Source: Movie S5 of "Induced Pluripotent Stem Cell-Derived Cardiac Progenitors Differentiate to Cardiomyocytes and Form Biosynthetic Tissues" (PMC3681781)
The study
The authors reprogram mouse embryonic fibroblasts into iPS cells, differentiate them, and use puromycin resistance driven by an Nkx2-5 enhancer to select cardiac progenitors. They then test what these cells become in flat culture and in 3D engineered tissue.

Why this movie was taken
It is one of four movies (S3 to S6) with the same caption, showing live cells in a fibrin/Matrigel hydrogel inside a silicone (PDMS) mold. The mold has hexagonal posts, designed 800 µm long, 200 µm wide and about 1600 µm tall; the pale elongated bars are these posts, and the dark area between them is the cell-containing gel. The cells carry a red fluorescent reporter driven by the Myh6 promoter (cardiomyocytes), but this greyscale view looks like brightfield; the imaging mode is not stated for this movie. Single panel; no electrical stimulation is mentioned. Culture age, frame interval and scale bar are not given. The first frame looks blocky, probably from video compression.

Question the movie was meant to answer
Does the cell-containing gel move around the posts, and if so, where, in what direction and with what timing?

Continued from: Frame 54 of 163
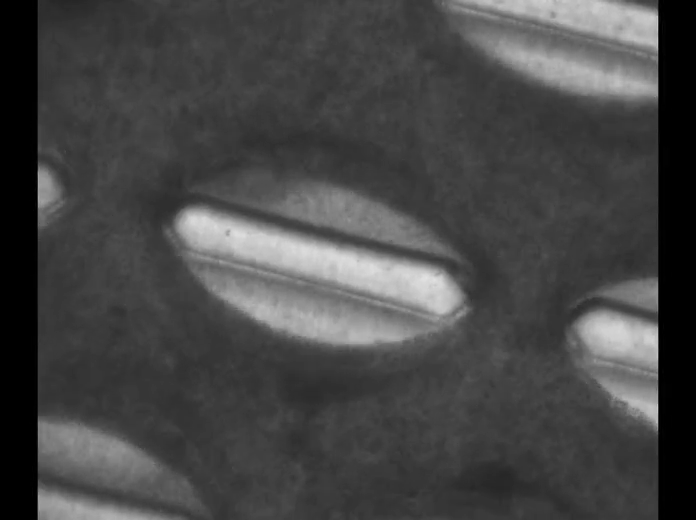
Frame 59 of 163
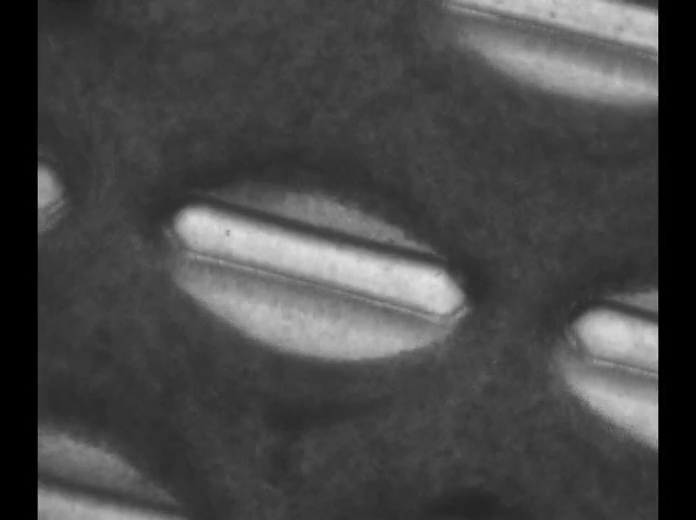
The tissue first finishes its eighth outward stroke, then makes its eighth return. In the finishing step the region beyond the shaded side, which had lagged, moves outward by about 20 µm, scaled to the designed post length. The central opening narrows by 10-15 µm, and the opening beyond the less shaded side hardly changes, having almost arrived. The outward motion is thus completed last by the region that turned last.

Then, within one frame interval, the less shaded opening at the central post widens by roughly 50 µm, while the shaded opening narrows and gel closes over its far corner. Openings at neighbouring posts follow around fixed posts, and the dense rim moves about 100 µm. Probably cardiomyocytes clear calcium, cross-bridges detach and strained fibrin recoils, although contraction elsewhere could drive the return.

This return exceeds the outward distance seen, so part of the eighth stroke was probably unrecorded, or it began from an incompletely relaxed position. Some gel margins look softer at this extreme, which could mean motion during exposure or gel tilting out of focus.

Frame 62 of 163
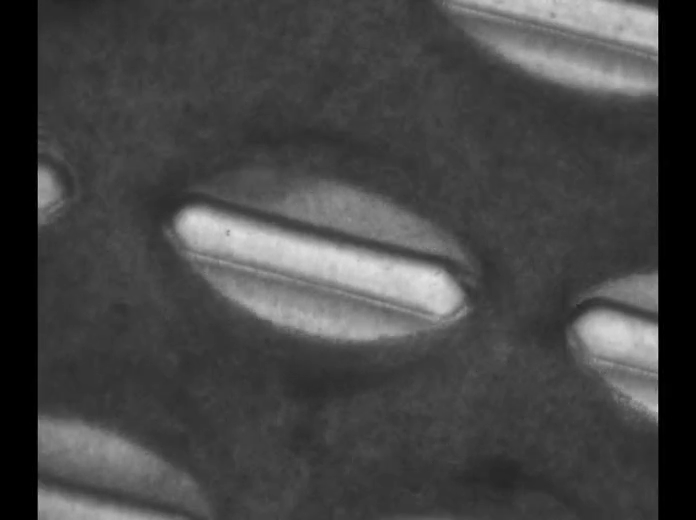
The tissue makes its ninth stroke in the direction of the first pull, probably as another calcium release in cardiomyocytes engages cross-bridges and strains the fibrin. At the central post, gel slides obliquely and the less shaded opening narrows by roughly 50 µm, scaled to the designed post length, undoing the last return. The shaded opening widens and reaches around one end, and gaps open at the neighbouring posts, which stay fixed.

Dark bands on both flanks again travel farther than the edges beside them, and the dense rim moves about 100 µm or more, so the posts probably restrain nearby gel or the gel tilts. The neighbouring margins that looked soft are sharper now, compatible with either tilt or less blur from motion.

Outward strokes have recurred about every five to eight recorded frames, suggesting pacemaker-like cycling. Near-identical frames precede the jump, however, so missed beats could hide the true rate, and recoil could still be the outward phase.

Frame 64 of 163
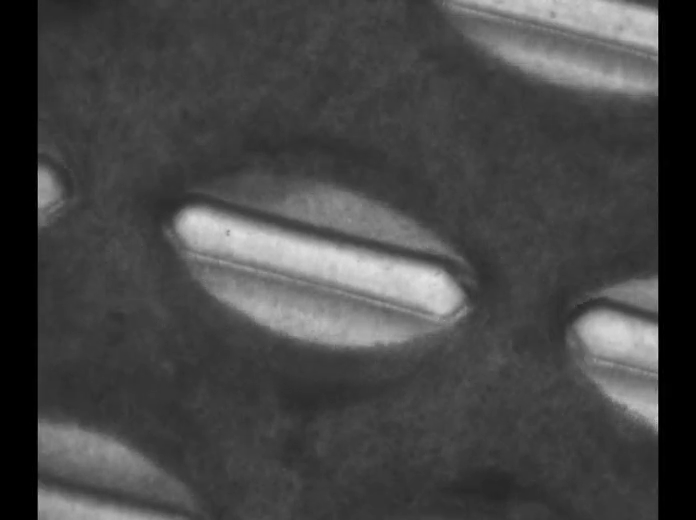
The tissue has started its ninth return, but only part of it is moving, so relaxation has probably been sampled early. At the central post the less shaded opening widens by roughly 20 µm, scaled to the designed post length, while the shaded opening narrows by slightly less and gel closes in around one end. The openings beyond the less shaded side and beyond the end of the post shift the same way, by 10-25 µm, and the dense rim moves roughly 45 µm along its path. The opening beyond the shaded side stays essentially where it was.

As cardiomyocytes pump calcium back into their stores, cross-bridges detach and strained fibrin would begin to recoil; contraction elsewhere could look the same. The same region lags as at the start of the first return, so the lag belongs to the tissue rather than to one irregular beat. Later excitation there would fit, as would slower strain transfer or a different load; simple synchronous towing of a stiff sheet would not.

The reversal comes within two frames, as did the fourth return, which was recorded short, and the fifth, which was full, so a brief recorded hold does not predict excursion size.

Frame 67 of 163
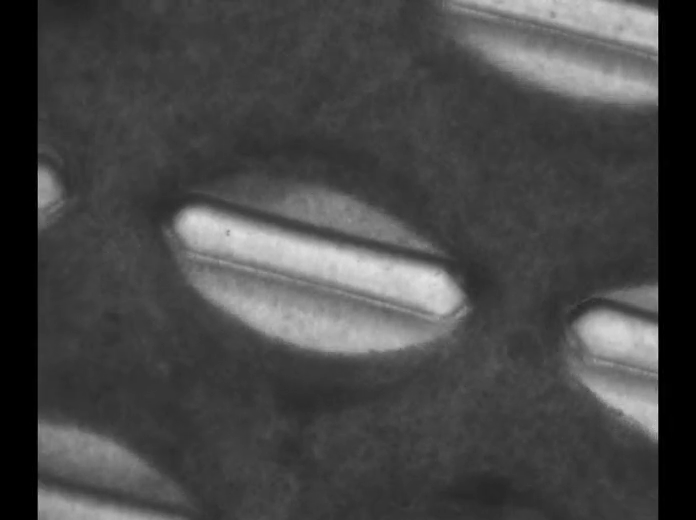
The tissue continues its ninth return in the same direction, and the region that had stayed behind now makes most of its move, so the previous position was a partway sample rather than a weak excursion. The likely process is ongoing relaxation: cardiomyocytes keep clearing calcium, cross-bridges detach, and strained fibrin and passive cell elasticity carry the gel farther back; contraction elsewhere remains possible.

At the central post the less shaded opening widens by roughly another 20 µm, scaled to the designed post length, bringing the return to about 40 µm, still short of the largest returns. The shaded opening narrows by somewhat less, and gel closes over the gap around one end of the post. At the post beyond the shaded side the gel edge moves about 25-30 µm and reaches its full width; at the post beyond the less shaded side it moves less than 10 µm and stays well short.

The regions therefore share the return but pass through it at different moments. The short position of the centre and far side may mean that they have not arrived or have already turned back unseen. Near-identical frames separate the steps, so a true pause in relaxation cannot be claimed.

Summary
This is a compacted engineered tissue in which progenitor-derived cells and fibrin form a sheet anchored around silicone posts. In frame 1 the gel has openings along the central post's long sides. Nine outward strokes were recorded, by frames 5, 13, 19, 27, 35, 40, 48, 54-56 and 62. Returns were seen at frames 8-10, 16, 21-24, 29, 37, 43-45, 51, 59 and 64-67. The step notes stop at frame 67; from there to frame 163 the same oblique cycle continues with the same range and no sign of fading.

The likely engine is spontaneous cardiomyocyte beating: calcium release engages cross-bridges, and calcium reuptake lets stretched fibrin and cell elasticity restore length. Calcium and voltage were not imaged, and no Myh6 reporter is visible here. A sibling movie with the same caption (Movie S6) shows red-fluorescent gel, presumably the Myh6 reporter, around openings of the same layout, moving along the same oblique line. That supports cardiomyocytes throughout the gel but does not show which cells pull.

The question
Largely answered for place and direction, partly for timing. The gel moves around the central post and its neighbours while the posts stay fixed. It slides obliquely: outward, the less shaded opening narrows and the shaded one widens and curls around one post end (frame 35); on return, this reverses (frames 16, 51). Full strokes move the edge roughly 45-60 µm, scaled to the designed post length. The rhythm is strikingly regular: the distinct images of the whole movie fall on one smooth repeating curve, scattering by only about 1 µm around it. The recorded pattern repeats about every 2.6 distinct images, or seven file frames. Repeated frames, sparse sampling and the unknown frame interval leave the true rate and stroke speed open, since whole beats could fit between images.

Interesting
First, regions do not turn together. The opening beyond the shaded side stays still while the rest begins to return (frames 8, 64), and moves the opposite way to the centre or far side at frames 32 and 54. Across the whole movie its cycle is offset by about a tenth of a beat from the opening beyond the less shaded side, with a smaller gradient in the gel itself. Confidence is high for the offset and low for its cause: delayed activation, slow strain transfer or uneven load. Which side truly leads depends on whether beats were missed. In fibrin patches of mouse ES-derived cardiomyocytes with adult fibroblasts, excitation travelled at about 5 cm/s [PMC5299411], which would cross this field in a few tens of milliseconds. Fast voltage or calcium imaging with strain mapping would separate the causes.

Second, the gel just outside the central opening travels about as far as the distant rim, roughly twice as far as the opening's edge. The gel between them slides with little net stretch over a full stroke, so deformation is concentrated beside the post, which may restrain nearby gel, or the edge may lie at another depth. This gives no evidence for contraction in this particular gel. Imaging several depths with embedded beads would test it.

Third, the contraction phase is still open. Put in order within one cycle, the sheet lingers near its outward position for about a third of the beat and reaches the return extreme only briefly. The notes take outward motion as contraction, but a short twitch toward the return side, from rest at the outward side, fits as well. The varying return positions (frames 29, 45, 51, 59) are explained by sampling one regular beat at different moments, so they are not evidence that relaxation was cut short. High-speed recording with calcium imaging, then blebbistatin to test whether myosin drives the motion, would settle this and exclude cyclic fluid flow.

